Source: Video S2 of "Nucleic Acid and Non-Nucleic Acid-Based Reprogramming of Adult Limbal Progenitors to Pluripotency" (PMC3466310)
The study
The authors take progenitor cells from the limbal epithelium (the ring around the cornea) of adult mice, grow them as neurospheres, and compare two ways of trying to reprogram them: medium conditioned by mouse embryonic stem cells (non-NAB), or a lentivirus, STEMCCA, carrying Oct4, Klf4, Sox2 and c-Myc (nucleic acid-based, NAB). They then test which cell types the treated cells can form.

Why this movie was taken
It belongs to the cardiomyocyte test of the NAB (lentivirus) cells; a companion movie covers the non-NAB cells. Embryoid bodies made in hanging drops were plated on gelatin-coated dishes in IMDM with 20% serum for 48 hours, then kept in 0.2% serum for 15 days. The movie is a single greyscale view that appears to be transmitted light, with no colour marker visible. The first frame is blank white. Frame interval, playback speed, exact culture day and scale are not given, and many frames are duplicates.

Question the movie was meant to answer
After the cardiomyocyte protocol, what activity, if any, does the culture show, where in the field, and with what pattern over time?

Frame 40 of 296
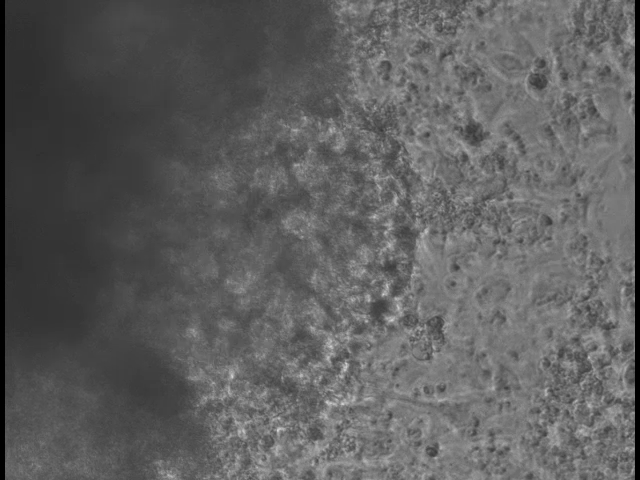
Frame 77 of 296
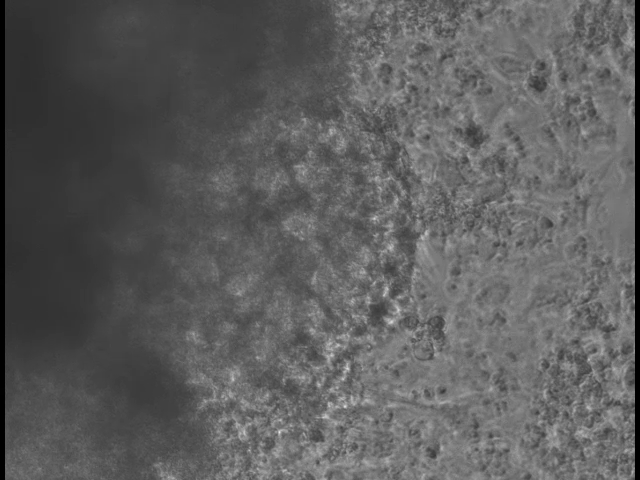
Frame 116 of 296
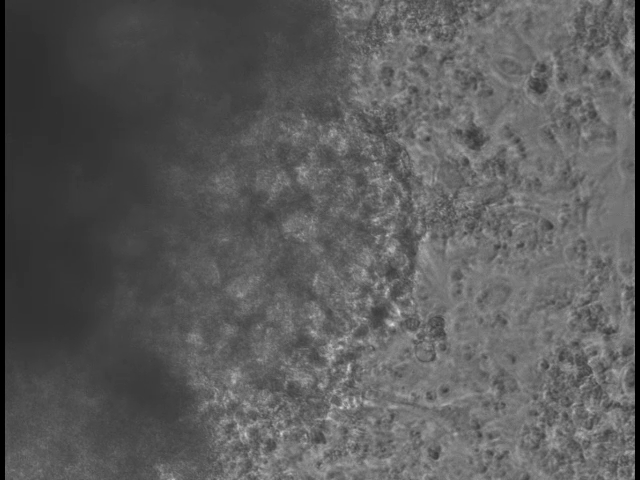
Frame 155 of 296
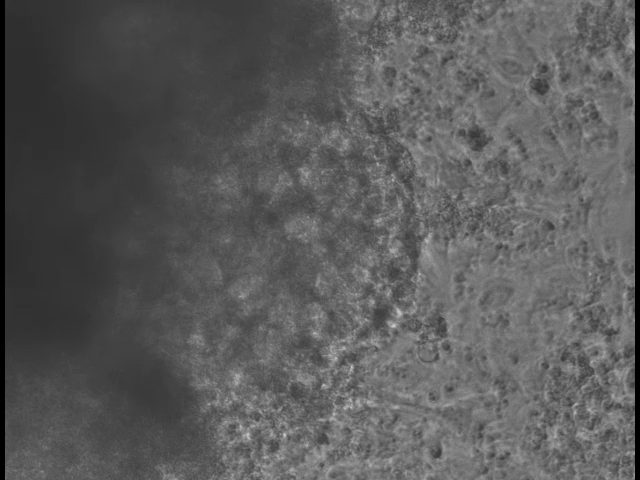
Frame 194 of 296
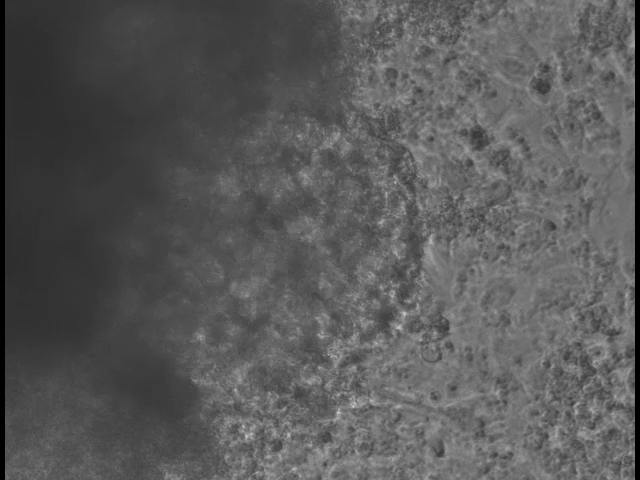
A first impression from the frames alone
Localised, reversible contraction in tissue derived from limbal epithelial progenitors. Seen: the shoulder leaves its resting pattern and returns to it ten times, in the same directions, while flat cells farther out stay still (frames 17 and 194 against 9 and 186). Known: coupled muscle cells shorten and recoil like this, whereas crawling and division do not reverse this way. Inference: a muscle-like population arose from a lineage that normally renews corneal epithelium. The motion does not show whether it is cardiac, smooth or skeletal muscle, and the movie does not show that the beating cells descend from limbal cells.

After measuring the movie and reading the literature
Beating patch in reprogrammed eye-surface stem cell culture
Part of one cell clump grown from reprogrammed mouse limbal (eye-surface) cells twitches about ten times at uneven intervals and springs back each time while flat cells farther away stay still, which is the beating heart-like muscle the authors already report.

First, what could not be tested: there is no stain, electrical recording, inhibitor or lineage label for the filmed patch, and no movie of unreprogrammed cells. Cause, muscle type and ancestry are therefore inferred.

The movie shows an embryoid body spreading over flat cells. The reader said its thick shoulder twitches ten times and returns each time. Measurement agrees for ten of ten events, nine secure and one weak. Tracking the 99 distinct images gives pulses at frames 7, 19-22, 40, 67, 82, 124, 145, 172-175, 196 and 256. Large pulses move the shoulder by about 1.8-2.2 pixels over a median near 0.12. With each event left out of its own template, direction still matches (cosine 0.80-0.95), and none of the other 87 images reaches the weakest event. Rest images before and after each beat correlate at 0.97-0.99. Flat cells farther out move 0.02-0.11 pixels during beats, although injected shifts of 0.3 pixels are detected there. This argues against stage motion.

Several measurements narrow the claim. Flat tissue bordering the shoulder is moved, by up to 0.43 pixels at the right and 0.79 below. The dark core is too noisy to judge, so the inner limit of the patch is unknown. Opposite-sign values reach -0.22, larger than the frame 145 beat (+0.18). Image 43, after the frame 40 beat, is displaced another way before rest returns. Beats at 40 and 172 follow a periodic compression dip by one image; the other eight do not.

Video S1, of cells reprogrammed without virus, has 32 pulses; all 18 large ones share a direction, while five weaker ones do not.

Beating heart muscle is the best explanation, and the paper says so: its text and this movie's legend call the cells beating cardiomyocytes. Parallel NAB cultures express troponin, myosin light chain and cardiac myosin transcripts. Calcium current and ventricular-like action potentials are shown only for the non-viral cells. NAB pluripotency rests on teratoma and coat-colour chimera; the GFP origin control is non-viral only.

No figure plots beat pattern. Intervals are uneven (CV 0.54), but Video S1 has the same value and the frame interval is unknown. The nearest other paper opened shows beating embryoid bodies on gelatin from mesenchymal cells reprogrammed with four factors.

Conclusion: the observation is real, the cautious interpretation holds, and this is the intended result of the movie, not a new finding.

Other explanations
Smooth or skeletal muscle twitching, about 6%: alpha-SMA is expressed and beating is irregular, but the protocol, troponin and alpha-MHC favour cardiac. Not excluded in this patch.
Stage shake, focus change or fluid movement, about 1%: should move the far sheet, which stays at 0.02-0.11 px at all ten events while 0.3 px injected shifts are detected.
Compression or spliced frames, about 1%: core image correlation dips every 33 frames (37, 70, 103, 136, 169, 202, 235, 268). Frames 40 and 172 follow a dip by one image, which counts for this rival, but the other eight events do not and the direction field is conserved.
Contaminating feeder or ES cells as source, low but untested in the movie: the GFP control was for non-NAB colonies only.

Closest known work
PMC3466310 (source; passages and all listed figures opened): same observation and same interpretation. Only the beat count, displacement map and interval spread are added here.
PMC3505546 (nearest other paper, passages opened): mouse mesenchymal stem cells reprogrammed with the same four factors, embryoid bodies plated on gelatin, beating regions with MHC and troponin T, supplementary video. Differs in cell source.
PMC3454439 (passages opened): human limbal epithelial cells made into iPS cells with teratomas; no beating heart cells in the passages read.
PMC3827186 (not opened; title and abstract opening only): beating cardiomyocytes from mouse iPS cells.
Nothing of biological substance is left as new.

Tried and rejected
Phase correlation failed on a library argument, replaced by plain cross-correlation. Drift was rejected as the source of pulses. A pure-shortening map was sought but divergence is mixed in sign, so no contracting focus is claimed. Motion of the dark core was tested and is below noise. Opposite-direction values at frames 10-13, 25-34, 70 and 91 (to -0.22) were not counted as beats; a baseline-filter effect is likely but untested. Frame 211 (amplitude 0.10, cosine 0.78) was left uncounted as too small.

